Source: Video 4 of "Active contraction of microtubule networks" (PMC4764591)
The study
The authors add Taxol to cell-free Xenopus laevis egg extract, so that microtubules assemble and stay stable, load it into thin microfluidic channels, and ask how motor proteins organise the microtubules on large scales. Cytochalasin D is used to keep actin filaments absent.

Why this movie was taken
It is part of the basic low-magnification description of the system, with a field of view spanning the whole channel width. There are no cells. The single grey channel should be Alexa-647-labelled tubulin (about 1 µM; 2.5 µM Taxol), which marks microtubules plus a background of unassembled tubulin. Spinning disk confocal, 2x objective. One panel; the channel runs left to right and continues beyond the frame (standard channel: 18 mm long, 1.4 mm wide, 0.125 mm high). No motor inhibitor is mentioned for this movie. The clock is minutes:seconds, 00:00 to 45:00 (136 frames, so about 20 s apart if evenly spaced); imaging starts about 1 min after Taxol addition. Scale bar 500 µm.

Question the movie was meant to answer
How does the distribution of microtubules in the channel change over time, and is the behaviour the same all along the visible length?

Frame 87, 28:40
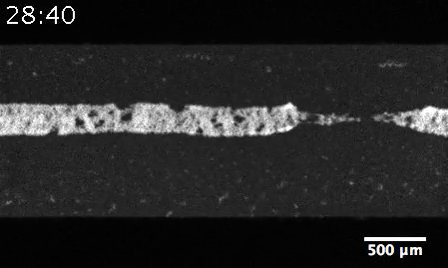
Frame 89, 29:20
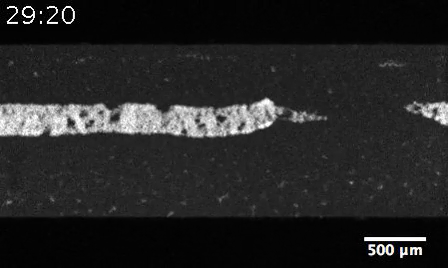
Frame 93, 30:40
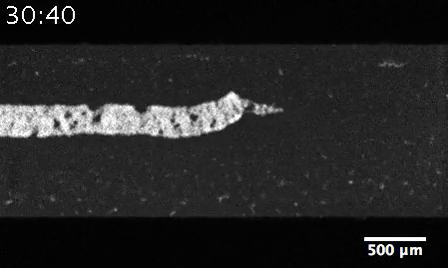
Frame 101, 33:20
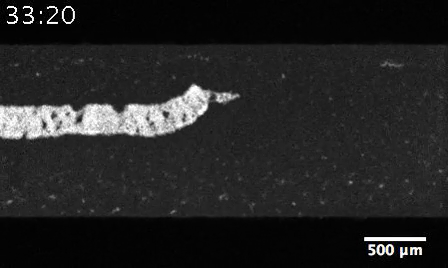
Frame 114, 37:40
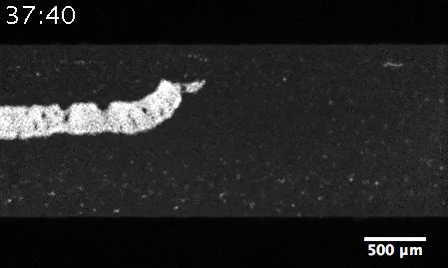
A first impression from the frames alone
The freed strip shortens by roughly 40% along its axis without getting narrower. Frames: width had nearly stopped changing by about 23:00, near 0.25 mm. After the bridge parts, the strip still shortens by about a quarter by 33:20 and about 40% by 45:00, while width stays near 0.25 mm and pores close. Inference: the width plateau was not a final packed density. Lengthwise continuity may hold an intact strip below the density its motors could reach, and release lets contraction resume along one axis only. The shortening is several times the earlier 7-8% stretch, so elastic recoil alone is unlikely. Established: this system is reported to contract toward a preferred final density. A 'final density' read from width in an unbroken channel could therefore underestimate the true endpoint. Limits: signal nears saturation and thickness is unseen.

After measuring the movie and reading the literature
Torn microtubule strip shortens lengthwise without narrowing
A microtubule strip that has almost stopped narrowing is still under lengthwise tension: in the one filmed break it then shortened by about a third and became about 40% brighter, so in that strip a settled width did not mark the densest state in projection; why it shortened is untested.

Two limits come first. Thickness and motor activity after a break were never measured, so neither true density nor cause can be tested here. And only one strip was filmed breaking after its width had settled.

Taxol-stabilised microtubules in frog egg extract pull together into a strip along a channel. The paper measures its width, finds the same final fraction in every channel, and concludes that the network stops at a constant density. Video 4 is shown as an example of tearing.

Following material points through the tear, the strip is nearly steady beforehand: axial strain changes by 0.2-0.5% per minute, and earlier stretch is 3-4%. When the last thread parts, the whole visible left piece shortens at once, at 8.6% per minute, with speed rising linearly towards the torn end. Over 16 minutes an interior segment falls to 0.64 of its length. It widens by 12%. Integrated tubulin signal stays within about 4.5%, so projected density rises at least 1.42-fold, and pores close. Specks outside stay still through the fast phase.

A second case is in Video 5. The 0.9 mm strip starts sliding about a millimetre at 14:40, past a fixed dark object; I infer a break outside the frame. Its length falls to 0.70 and its unsaturated intensity rises 1.48-fold. So 2 of 2 freed pieces shorten, while 2 of 2 intact recordings keep their length within 2%.

This second case also limits the claim. The strip was released while intact strips still had 12-16% of narrowing ahead, and it ends no brighter than the intact 0.44 and 1.4 mm strips in the same file (91 against 99 and 93). Display scale may differ, but backgrounds are alike. It supports held tension, not a denser endpoint. That rests on Video 4 alone.

The best reading is that a strip of held length carries axial tension while its width settles, and shortens when freed. The paper's scalar stress predicts little axial tension at the plateau; that is my inference. Thickening by about 1.3-fold or more could keep volume density constant; the width's weak response argues against it, as does an actomyosin sheet of nearly constant thickness. Stored elastic stress and continuing motor work cannot be told apart, and the fast 2-minute component fits recoil.

The paper notes tears and a Poisson ratio near zero, but its Figs 2, 3 and 5 and two supplements plot no axial strain. Boundary-held contraction is known in actomyosin gels (PMC5067607). What remains new is the filmed release of the held axis in a microtubule network, within a limited search of open papers.

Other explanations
1. Viscoelastic recoil of stress stored at fixed length (about 45% as main contributor; not exclusive of held tension). For: instant onset, uniform strain, a fast 2-min component. Against only its simplest form: visible stretch was 3-4% (Video 4) and about 1% (0.9 mm), against 36% and 30% shortening. Stress built by motors at fixed length leaves no stretch, so this stays open.
2. Constant volume density by out-of-plane thickening (about 20%). Conserved projected signal and the 12% widening of Video 4 fit it; 2x optics cannot see it. Against: width responds no more than in intact strips; in actomyosin sheets lateral contraction hardly changed thickness (PMC6018151).
3. The strip was still short of its final density and simply caught up along the freed axis (about 25%; favoured for the 0.9 mm strip by its brightness and early release). Against in Video 4: width near plateau at 28 min, and axial rate 0.2-0.5%/min before against 8.6%/min after.
4. Fluid flow, drift or pushing (<5%): specks and the fixed dark object stay still (the 0.9 mm speck check includes that fixed pattern and is weaker).
5. Projection, fold or tracking artefact (<5%): signal kept, pores close, second recording agrees.

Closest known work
Nearest opened:
- PMC4764591 (source; opened): same movies; tearing and Poisson ~0 in width; claims constant final density. New here: axial shortening after release, its rate, signal conservation, and a second case in Video 5.
- PMC5067607 (actomyosin gel boundaries; passages read): force balance at boundaries sets shape; gels attached along one axis contract on the free axis; contraction ends at maximal packing or when elasticity is too high for the motors. Same principle, in actin; in the passages read no late release of the held axis with density followed.
- PMC6018151 (actomyosin sheets; passages read): effective Poisson ratio ~0; final state balances motors and elasticity. No break or release in the passages read.
- PMC9835929 (kinesin-4 microtubules; passages read): global contraction and self-tearing; no axial release or density comparison in the passages read.
- PMC4764552 (Insight; opened): repeats 'same final density'; nothing on tears.
- PMC11383436 (abstract only): kinesin network contraction; not this test.

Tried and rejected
- Column-wise widths mix material and fail at the bent lip; replaced by material segments.
- Early arc lengths between seeds were inflated by transverse contraction; replaced by centreline projection.
- First 0.9 mm tracking locked onto the fixed dark object or used the wrong background (whose mass column is invalid); redone in a check. Stretch agrees between checks.
- A check values for 0.44 mm width and intensity were segmentation failures; fixed in a check. First width fit failed; redone in a check.
- The 0.16 mm strand was too thin to track.
- Withdrawn from the earlier draft: that the 0.9 mm strip also passed its endpoint, and a corrected tubulin concentration of 40-45 uM. The brightness of intact strips in a check does not support them.

